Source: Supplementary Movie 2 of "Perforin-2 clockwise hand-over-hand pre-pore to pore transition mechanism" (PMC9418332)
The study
Perforin-2 (PFN2) is an immune pore-forming protein that assembles into 16-subunit pre-pore rings on membranes. Acid pH was already known to trigger conversion of pre-pores to pores. The authors use high-speed atomic force microscopy (HS-AFM) and molecular dynamics simulations to study how this conversion proceeds.

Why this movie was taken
It is the acidic recording; Supplementary Movie 1 shows pre-pore rings at pH 7.5. Recombinant mouse PFN2 ectodomain was assembled into densely packed pre-pore rings on a supported E. coli lipid bilayer at pH 7.5, then HCl was added to the fluid cell to reach about pH 4.0. Room temperature, no fluorescent label: the image is surface topography, brighter meaning higher. Four panels show the same field: left, the single frame with its clock; then, according to their labels, averages over frames n to n+1, n to n+2 and n to n+3. 200 ms per frame; the clock runs from -2.0 to 24.4 s, with zero set by the authors from an event in the recording. Scale bar 50 nm.

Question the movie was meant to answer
What happens to individual PFN2 rings over time at acidic pH, and is there any spatial or temporal order to it?

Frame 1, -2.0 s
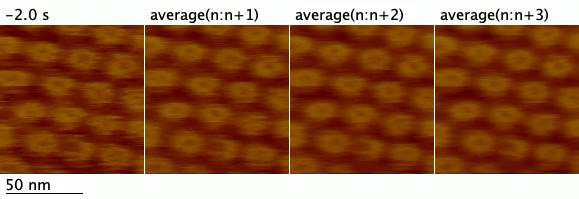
Perforin-2 is a pore-forming protein that macrophages and other cells use against engulfed bacteria. Sixteen subunits assemble into a pre-pore ring on the membrane. Each carries a MACPF domain, whose folded helices can refold into β-hairpins that join a membrane-spanning barrel, and a P2 domain that helps hold the ring on lipid. In cells, phagosome acidification is thought to supply the trigger, keeping assembled rings harmless until they reach the bacterium. Here HCl replaces that signal, and a bacterial lipid bilayer carries only the ectodomain. The HS-AFM tip reads surface height, so it can follow subunits that rise or sink, but not ion flow or the barrel buried in the membrane.

Two seconds before the authors' time zero, the rings still look mostly like pre-pores. They are densely packed, about 20 nm across, with shallow central depressions and similar heights, and no ring stands clearly above its neighbours. The averages show the same lattice, so the rings barely diffuse, which should let each be followed individually. One ring in the lower row looks like an arc, low on one side even after averaging; it may be an incomplete assembly or a ring already changing. The question is whether subunits convert together, at random or in sequence.

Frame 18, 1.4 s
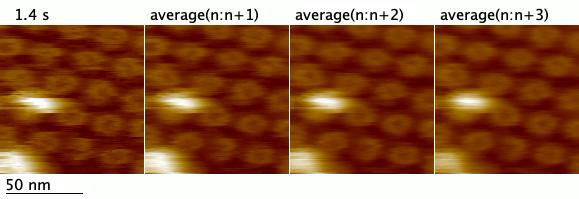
Two rings have begun a large conformational change while most neighbours still look like pre-pores, so shared acid exposure has not fired the lattice together. The first kept pre-pore height through -0.4 s. By 0.2 s it was slightly taller with its centre no longer resolved, and by 0.8 s part of it stood far above the lattice. That early rise probably fits the authors' time zero.

The rise is uneven: at 0.8 s one side was highest, and by 1.4 s the peak had moved along the rim, clockwise as displayed, leaving another side at intermediate height. This favours subunits changing in sequence over a whole-ring jump, although tip drag smears the tall feature, so direction is provisional. Lifting or partial detachment could also contribute.

The second ring, at the field edge, rose between 0.8 and 1.4 s. A low ring lies between the two, arguing against simple neighbour-to-neighbour spread. The arc-like ring stayed low, making incomplete assembly or a standing gap likelier than ongoing conversion.

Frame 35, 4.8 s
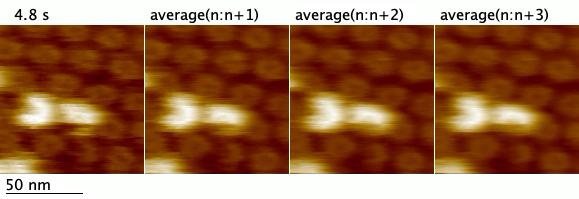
Conversion runs clockwise, as displayed, around most of the first ring and then stops, while a touching neighbour starts its own. The tall region passes along the upper rim to the far flank by 1.6 s and curves under by 2.0 to 2.4 s, so about three quarters of the rim rises in some two seconds. The open arc left behind persists to 4.8 s. In structures of PFN2, acid turns each MACPF domain about 180° relative to P2, and HS-AFM finds the oligomer standing taller (PMC6989145). Probably a subunit can make that turn only after its neighbour on one side has made room, and the gap marks where the ring first opened, although the break itself is not resolved.

The adjoining ring begins at 2.0 s on the flank touching the first ring, rises along its upper rim by 2.6 s and reaches its far side by about 4.0 s, again clockwise. Contact may therefore nudge a packed neighbour, though chance or tip disturbance could too. Another ring at the field edge may be rising. Most others, including the low arc-like one, remain at pre-pore height.

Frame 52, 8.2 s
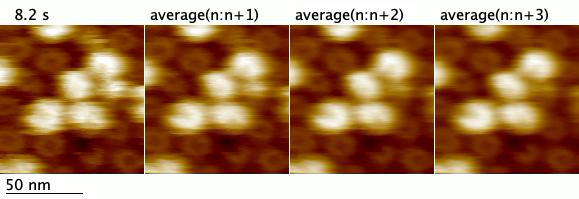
Conversion is now recruiting rings faster, and each rises part by part in the same sense. A ring about a row away from the first pair begins on one flank at 5.0 s; its tall region extends across the top to the opposite flank by 6.2 s and reaches the lower rim by 6.6 s, clockwise as displayed. The ring between it and the pair starts at 7.0 s on the side facing the pair and is tall nearly all round by 7.8 s. Another ring touching both begins at its upper rim at 8.0 s, and more rise at the field edges. The new cluster supports contact helping neighbours, but the separated start suggests spontaneous firing too.

The first ring's opening narrows between 7.4 and 8.2 s, but the same side stays lower. The arc is therefore probably a resting form rather than a brief intermediate, as PFN2 pores on liposomes are mainly open arcs (PMC9713709).

The low arc-like assembly is disturbed: tall material flashes over its open side at 5.0 to 5.2 s, and from 5.6 s a deep gap lies there beside a shorter arc. Subunits probably detached or shifted. The other pre-pores of the lower rows remain low.

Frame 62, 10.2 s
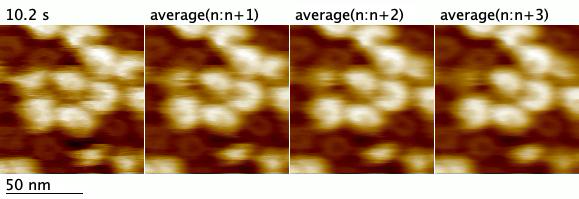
Conversion again travels around one ring rather than lifting it at once. In the ring touching the cluster's right side, the tall patch lay along the upper rim at 8.2 to 8.6 s, reached the outer flank by 8.8 s and curved under by 9.6 s. It remains an arc at 10.2 s, with the side facing the cluster still lower. That order is clockwise as displayed, like the first ring, and its persistence in the averages makes tip drag a weaker explanation. Probably a changed subunit loads the next across their shared interface, and the ring's built-in handedness favours one direction.

The low arc-like ring gains a tall patch at 9.6 s and keeps it, so if it is incomplete, a closed ring is not needed to begin conversion. It lies apart from the main cluster, which favours independent firing. More rings rise at the cluster's edges and in the lower corner, but many pre-pores remain. Membrane insertion is still unseen.

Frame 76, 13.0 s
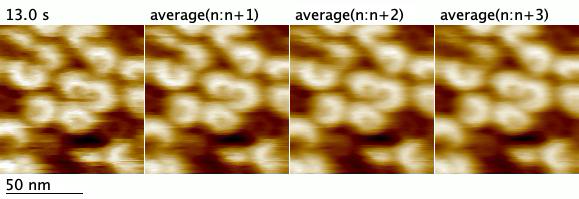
Conversion recruits more rings, and three with quite different starting points again rise clockwise as displayed. On the cluster's upper-left side, a ring that began on the flank facing the cluster just before 10.2 s rises under its lower rim to the opposite flank by 10.4 to 10.6 s, and is now an arc open at the top. In the lower corner, a ring that looked closed as a pre-pore starts at its lower right, extends under and up its left flank by 10.6 s and reaches its top by 11.0 s, leaving an arc open to the right. The ring above the upper-left arc keeps pre-pore height through 12.2 s, has a tall patch along its upper rim at 12.6 s and is tall down its right flank by 12.8 to 13.0 s.

Starts at different rim positions and gaps facing different ways cannot all come from scanning in one direction, so the shared order probably lies in the subunit interface. Each rise takes about a second or less once begun.

The ring on the cluster's right remains open toward its neighbour. Rings at the lower-left edge also rise. A pre-pore beside the cluster's lower right stays low, so contact alone is not sufficient.

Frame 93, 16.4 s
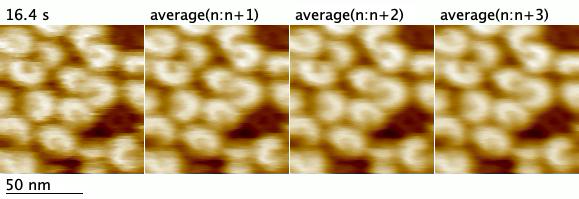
Conversion now reaches most of the field, and one more ring is caught going through it in order. Below the cluster, a site still at pre-pore height at 13.0 s begins to rise on its upper left at 13.2 s. The tall region runs along the upper rim by 13.8 to 14.0 s and down the right flank by about 15.0 s, while the lower-left side stays lower. This again is the clockwise order, with most of the rim raised in just under two seconds.

Rings at the left edge also rise by about 14.2 s. At the top, two touching rings form an S-like pair of arcs. The ring on the cluster's right is still open after almost seven seconds, the first ring is still lower on the side where its gap lay, and the lower-corner ring keeps its opening. Arcs are therefore probably the usual outcome here rather than a few stalled assemblies: if turning each MACPF domain requires the ring to open, the ring need not close again. A lipid edge could complete such a pore, but the tip does not show it.

The pre-pores beside the cluster's lower right and in the upper corner stay low despite tall neighbours. Firing probably depends on a chance slow step within each ring, with contact at most a modest aid.

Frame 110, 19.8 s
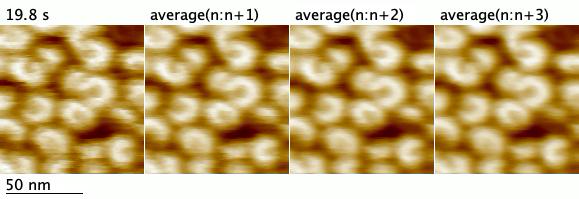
One of the last pre-pores in the field, the ring beside the cluster's lower right, has now fired. It was still a closed, low ring through 19.2 s; at 19.4 s its upper rim stands tall, and at 19.8 s the raised part still covers only the upper and upper-right rim, with the rest low. It had sat beside raised neighbours for about ten seconds, whereas others converted within about two seconds of starting. The slow step is therefore starting. Probably an interface in the closed ring must first open to free one subunit, after which its neighbours follow quickly; that opening is not resolved here.

A pre-pore cut by the bottom edge also rises, between 16.4 and 17.6 s. The upper-corner pre-pores remain low. The ring on the cluster's right is still an open arc after about ten seconds.

Near the top, the upper end of one raised arc drops away between 18.4 and 18.6 s, leaving a lasting gap and a shorter arc. Because the neighbours barely move, subunits probably detached or that arc shifted; the tip could have helped. A raised arc is thus not always fixed.

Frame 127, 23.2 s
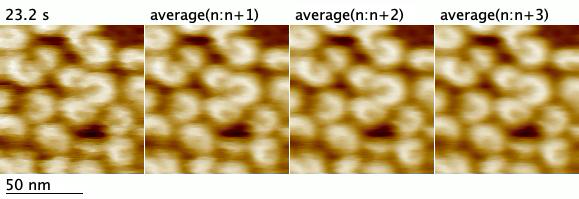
The late ring beside the cluster's lower right completes its visible conversion quickly and in the usual order. From its upper rim the tall region takes in the right flank at 20.0 s and the lower right by 20.2 s, clockwise as displayed. After about 20.4 s it hardly changes, and its left and lower-left sides stay lower, so a pre-pore that had looked closed ends as an arc. More than 19 s of waiting thus ended in a rise of about one second, supporting a rare starting step followed by fast subunit-to-subunit change. This arc still looks a little lower than its tallest neighbours, so some subunits may not have fully settled.

The deep gap beside it, where the low arc-like assembly lost its upper part, now stands out as a small pocket between tall neighbours. Elsewhere the raised arcs largely hold their shapes, including the shortened one near the top. The cluster's right-hand arc remains open after about 13 s, while the upper-corner pre-pores stay low, so acid exposure has still not fired every assembly.

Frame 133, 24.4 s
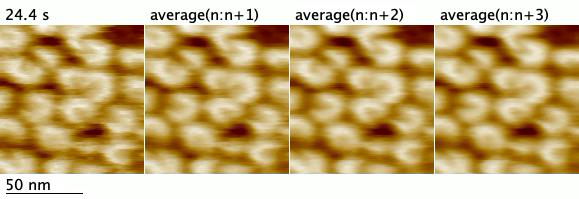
The lattice has settled: no further ring visibly starts, completes or reverses conversion in this last 1.2 s. Rims flicker between single scans, but the averages keep the same raised arcs and gaps. The raised state therefore looks stable on this timescale, as expected if refolding is effectively one-way, though a slower reversal would be missed.

The converted assemblies that can be read mostly keep one lower or open side, and these face left, right, up and down in different rings. The arc on the cluster's right has stayed open for more than 14 s. The lower-corner ring and the late ring looked closed as pre-pores and are now open, so subunits missing from the start cannot explain them all; the gaps probably arise with conversion. The upper corner stays low, with a faint dark-centred ring still in the averages, consistent with an unfired pre-pore.

Across the movie, rings fired at scattered times and then rose progressively around the rim, clockwise as displayed wherever the order could be followed. That favours slow, largely chance initiation followed by fast, one-way subunit-to-subunit change, with neighbour contact a possible modest aid. Surface height still cannot confirm barrel insertion or an open pore.

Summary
Perforin-2 stays harmless as a 16-subunit pre-pore until acid lets its subunits refold, so pore formation can be confined to the acidified phagosome. At -2.0 s, packed rings about 20 nm across sit at similar low height. The first ring rises from 0.2 s, clockwise as displayed around about three quarters of its rim by 2.4 s, and stays an arc whose gap later narrows but does not close. A touching neighbour follows from 2.0 s, and a separate site fires at 5.0 s. Raised arcs fill much of the field by 13.0 s and most of it by 16.4 s. One late pre-pore waits until 19.4 s, then rises within about a second. By 24.4 s, raised arcs are stable and the upper corner remains low. In the authors' pH 7.5 recording, rings stay low for 71 s, so the rise belongs to the acid condition. Rare initiation followed by fast, one-way subunit-to-subunit change probably explains this pattern. The tip reports height, so membrane insertion and open channels remain unseen.

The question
At acidic pH, closed pre-pore rings become tall arcs, and the movie shows a clear order within each. The rise starts at one place and extends round the rim clockwise as displayed in all ten rings where it could be followed (for example 0.2 to 2.4, 5.0 to 6.6, 8.0 to 9.6, 9.8 to 11.0, 12.4 to 13.0 and 19.4 to 20.2 s), though two were fast or partly smeared. Starting points and final gaps face different ways, so scanning in one direction does not explain the order. A whole front takes roughly 0.5 to 2 s. Between rings, firing times are scattered. Contact may help (2.0 and 7.0 s, starts facing raised neighbours), but separate starts (5.0, 9.6 s) and the ring that waited until 19.4 s show it is neither necessary nor sufficient. Raised parts mostly stay raised, though one arc lost its upper end at 18.6 s. Single-subunit steps, the first opening of a ring and barrel insertion are not resolved.

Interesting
First, the shared direction suggests that the subunit interface lets change pass one way only. In a proposed model, the MACPF domain at a crack in the ring turns about 180° and the change then spreads to the other end (PMC9713709). Streptolysin O, by contrast, propagates clockwise and counterclockwise about equally (PMC9884259), so one-way travel is not general. I am fairly confident of the direction, less of its cause. Mutating one interface face, or locking a few subunits, would test where the front stops.

Second, arcs look like the usual end state. Rings that looked closed as pre-pores ended open, and PFN2 pores on liposomes are mainly arcs (PMC9713709). The gap probably marks where the ring opened, but subunit loss could contribute, as in the assembly disturbed at 5.0 s. Subunit counts before and after, with ion-flow measurements, would show how many subunits remain and whether arcs conduct.

Third, waiting times vary from about zero to over 19 s, while each rise takes about two seconds or less. Opening a closed ring may therefore be rate-limiting. I am confident of the spread, less of its cause, since local pH and tip force are unmeasured. Waiting times of deliberately incomplete and closed pre-pores, across fixed pH and tip force, would test this.

